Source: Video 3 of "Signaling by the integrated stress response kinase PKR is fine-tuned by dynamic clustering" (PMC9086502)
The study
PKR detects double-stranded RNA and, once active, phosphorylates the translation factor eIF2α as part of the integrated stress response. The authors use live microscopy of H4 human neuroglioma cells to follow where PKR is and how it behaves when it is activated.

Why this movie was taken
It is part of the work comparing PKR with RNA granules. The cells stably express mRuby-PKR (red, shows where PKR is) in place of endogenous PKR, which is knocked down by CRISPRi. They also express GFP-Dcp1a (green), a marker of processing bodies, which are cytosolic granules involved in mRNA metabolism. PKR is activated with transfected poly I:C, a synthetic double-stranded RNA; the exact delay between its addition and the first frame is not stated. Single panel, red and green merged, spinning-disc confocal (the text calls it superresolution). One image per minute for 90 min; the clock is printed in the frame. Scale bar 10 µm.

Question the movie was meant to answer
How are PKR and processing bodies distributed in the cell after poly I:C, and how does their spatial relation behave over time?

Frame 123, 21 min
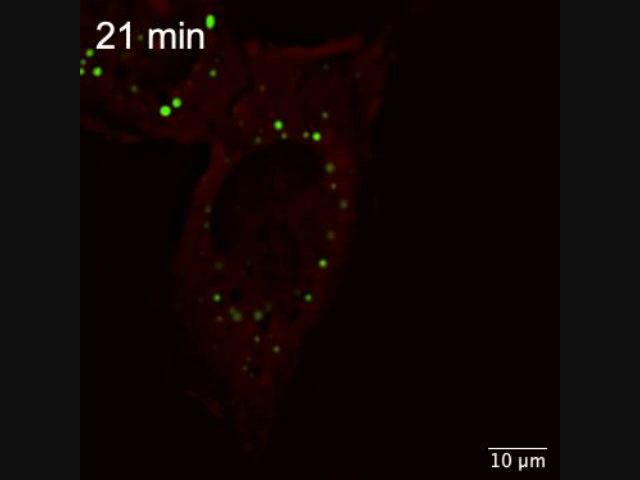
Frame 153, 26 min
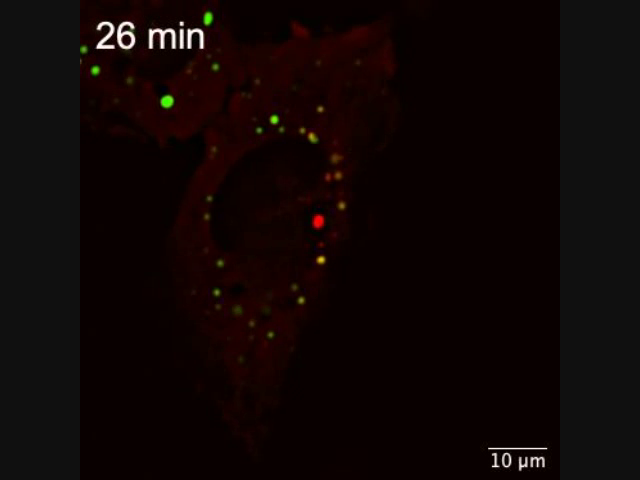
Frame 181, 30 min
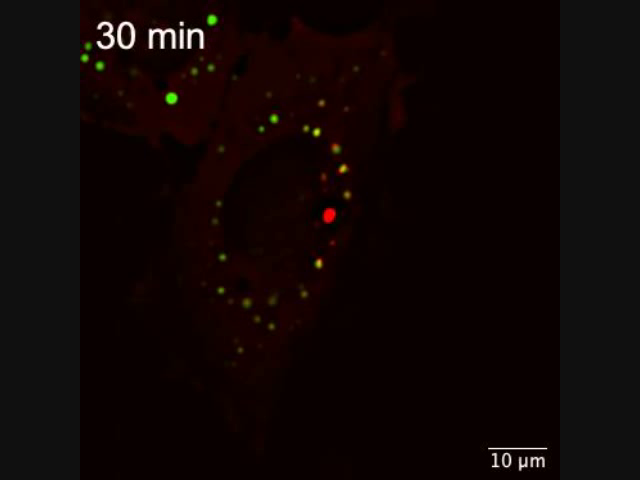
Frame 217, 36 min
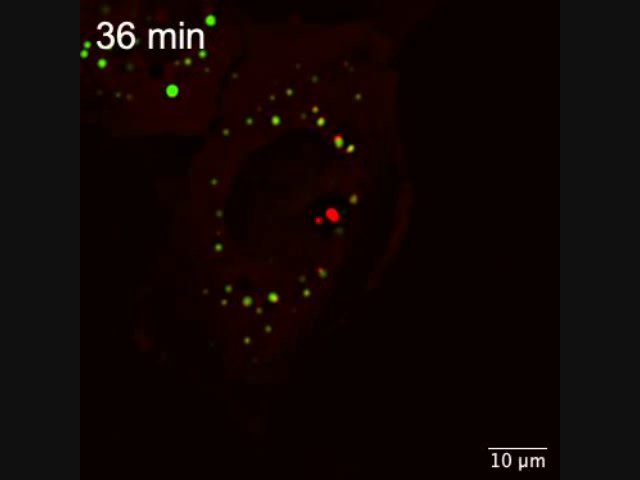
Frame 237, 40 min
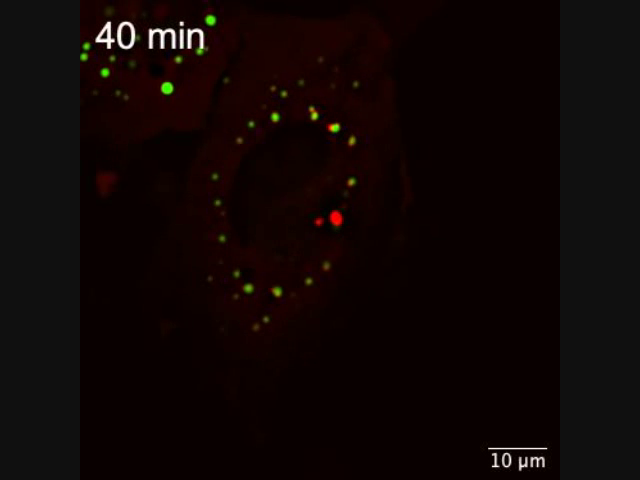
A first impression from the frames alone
PKR first overlaps Dcp1a, then resolves into a separate docked domain on the same granules. Seen: from about 25 min, nearby processing bodies gain mRuby-PKR that coincides with Dcp1a. By 30-36 min the clearest granules are two-sided, with PKR on one edge, and stay so while moving. Known: PKR foci next to processing bodies have been reported, but static adjacency does not reveal an initial mixed stage. Inference: PKR or PKR-bound RNA may enter or coat the condensate, then demix as PKR multimerises on duplex RNA. A thin coat that later gathers into a cap would look the same. If real, processing bodies could be an early landing site for dsRNA-PKR complexes.

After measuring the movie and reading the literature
PKR overlaps RNA granules, then separates beside them
In one cell given artificial viral-type RNA, the sensor protein PKR first overlaps some RNA-processing granules and later forms its own patch on their side, clearly so in 4 of 14 tracked granules, and the authors of the movie already report this.

The tests that could separate mixing from coating, and a cause from a coincidence, cannot be run here: there is one focal plane, unlabelled RNA, no PKR mutant with a granule marker, and one cell. What can be tested is whether PKR and Dcp1a coincide first and lie side by side later.

They do, in fewer granules than the eye suggests. PKR appears on processing bodies near the first large assembly at about 24-25 min. Of 14 tracked granules, 4 begin coincident and end clearly offset, whether or not I correct for green leaking into red. Three are already offset when first measured. Seven cannot be counted, because they barely separate or depend on the correction, and a simulation shows that leak hides offsets when red is weak. The offset rises in 13 of 14, but that alone does not prove an overlapping start. In the best granule, T24, PKR and Dcp1a coincide for 12 min in good focus, then part. Sustained separation begins at 36, 37, 42 and 58 min in the four, mostly after the reader's window.

Some results went against the reading. The showpiece granule, T20, was blurred during its overlapped phase. T30 separated, partly returned, and separated again. The neighbour-cell control works for dim granules only. Early red is slightly wider than green in all four, and red brightens clearly in three, so a coat or a growing surface focus remains open. Motion between channels does not explain the offset.

I therefore accept overlap followed by attached separation in these four granules, and give internal mixing about 45%. That RNA or multimerisation causes it, or that processing bodies are a landing site for dsRNA-PKR, is untested; the paper finds that PKR clusters form without processing bodies.

None of this is a new finding. The movie's legend says clusters and processing bodies 'de-mix in a time-dependent manner'; the text gives about 15 min to ejection and describes continued apposition and 'potential tethering'. Fig. 2B shows the same cell. Corbet et al., PMC9388085, cite that result and see occasional adjacency in fixed cells. What remains is small: per-granule distances and staggered timing, and the remark that Fig. 2C's flat correlation and the Fig. 6 model do not show the separation.

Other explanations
Thin coat gathering into a cap, about 25%: for, red slightly wider than green in 4 of 4; against, the difference is small and granules are near the resolution limit, so it cannot be decided.
PKR focus at the surface that grows outward, about 20%: for, red brightens clearly in 3 of 4; against, T24 hardly brightens while its offset rises from 0.65 to 2.76 px.
Focus above or below that later turns sideways, about 10%: possible for T20, which was defocused early, and fits T30's temporary return; unlikely for all four together. No z-stack.
Leak hiding an early offset: likely enough in the weak-red tracks that I do not count them; under 5% for the four. At red 70 a true 2.5 px is still recovered as 1.8-2.1 px.
Over-correction of leak creating a late offset: excluded for the four, which separate uncorrected; not excluded for T7.
Channel lag in motion, under 3%. Chromatic shift, under 3%: offset directions scatter; bright-granule control unavailable.

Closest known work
PMC9086502 (source, opened): nearest; same cell, same event, same reading (colocalise, de-mix, stay apposed). Left as new: only per-granule distances and their staggered timing (4 of 14 secure).
PMC9388085 (Corbet et al. 2022, opened): PKR foci do not colocalise with DCP1B in fixed A549 cells, are occasionally adjacent to P-bodies in U-2 OS, and the authors cite the source's de-mixing as a partial reason; no time course of separation in the passages read.
PMC11234502 (review, seen in search only, not opened).

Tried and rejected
My first count (13 of 14 as 'first overlap, then separation') was too wide: all that rises in 13 of 14 is the offset, and only 4 of 14 show overlap then separation whatever the leak correction. My first simulation used strong red and little leak (87-90% recovery); with weak red recovery drops to 38-73% of 2.5 px, so weak-red tracks were dropped. The statement that the neighbouring cell stays aligned holds for dim granules only; bright ones could not be fitted. T20 rejected as evidence for mixing because of blur. Channel lag and a randomly turning pair rejected as sole causes. Videos 7 and 8 carry other green proteins in separate panels and cannot test this.

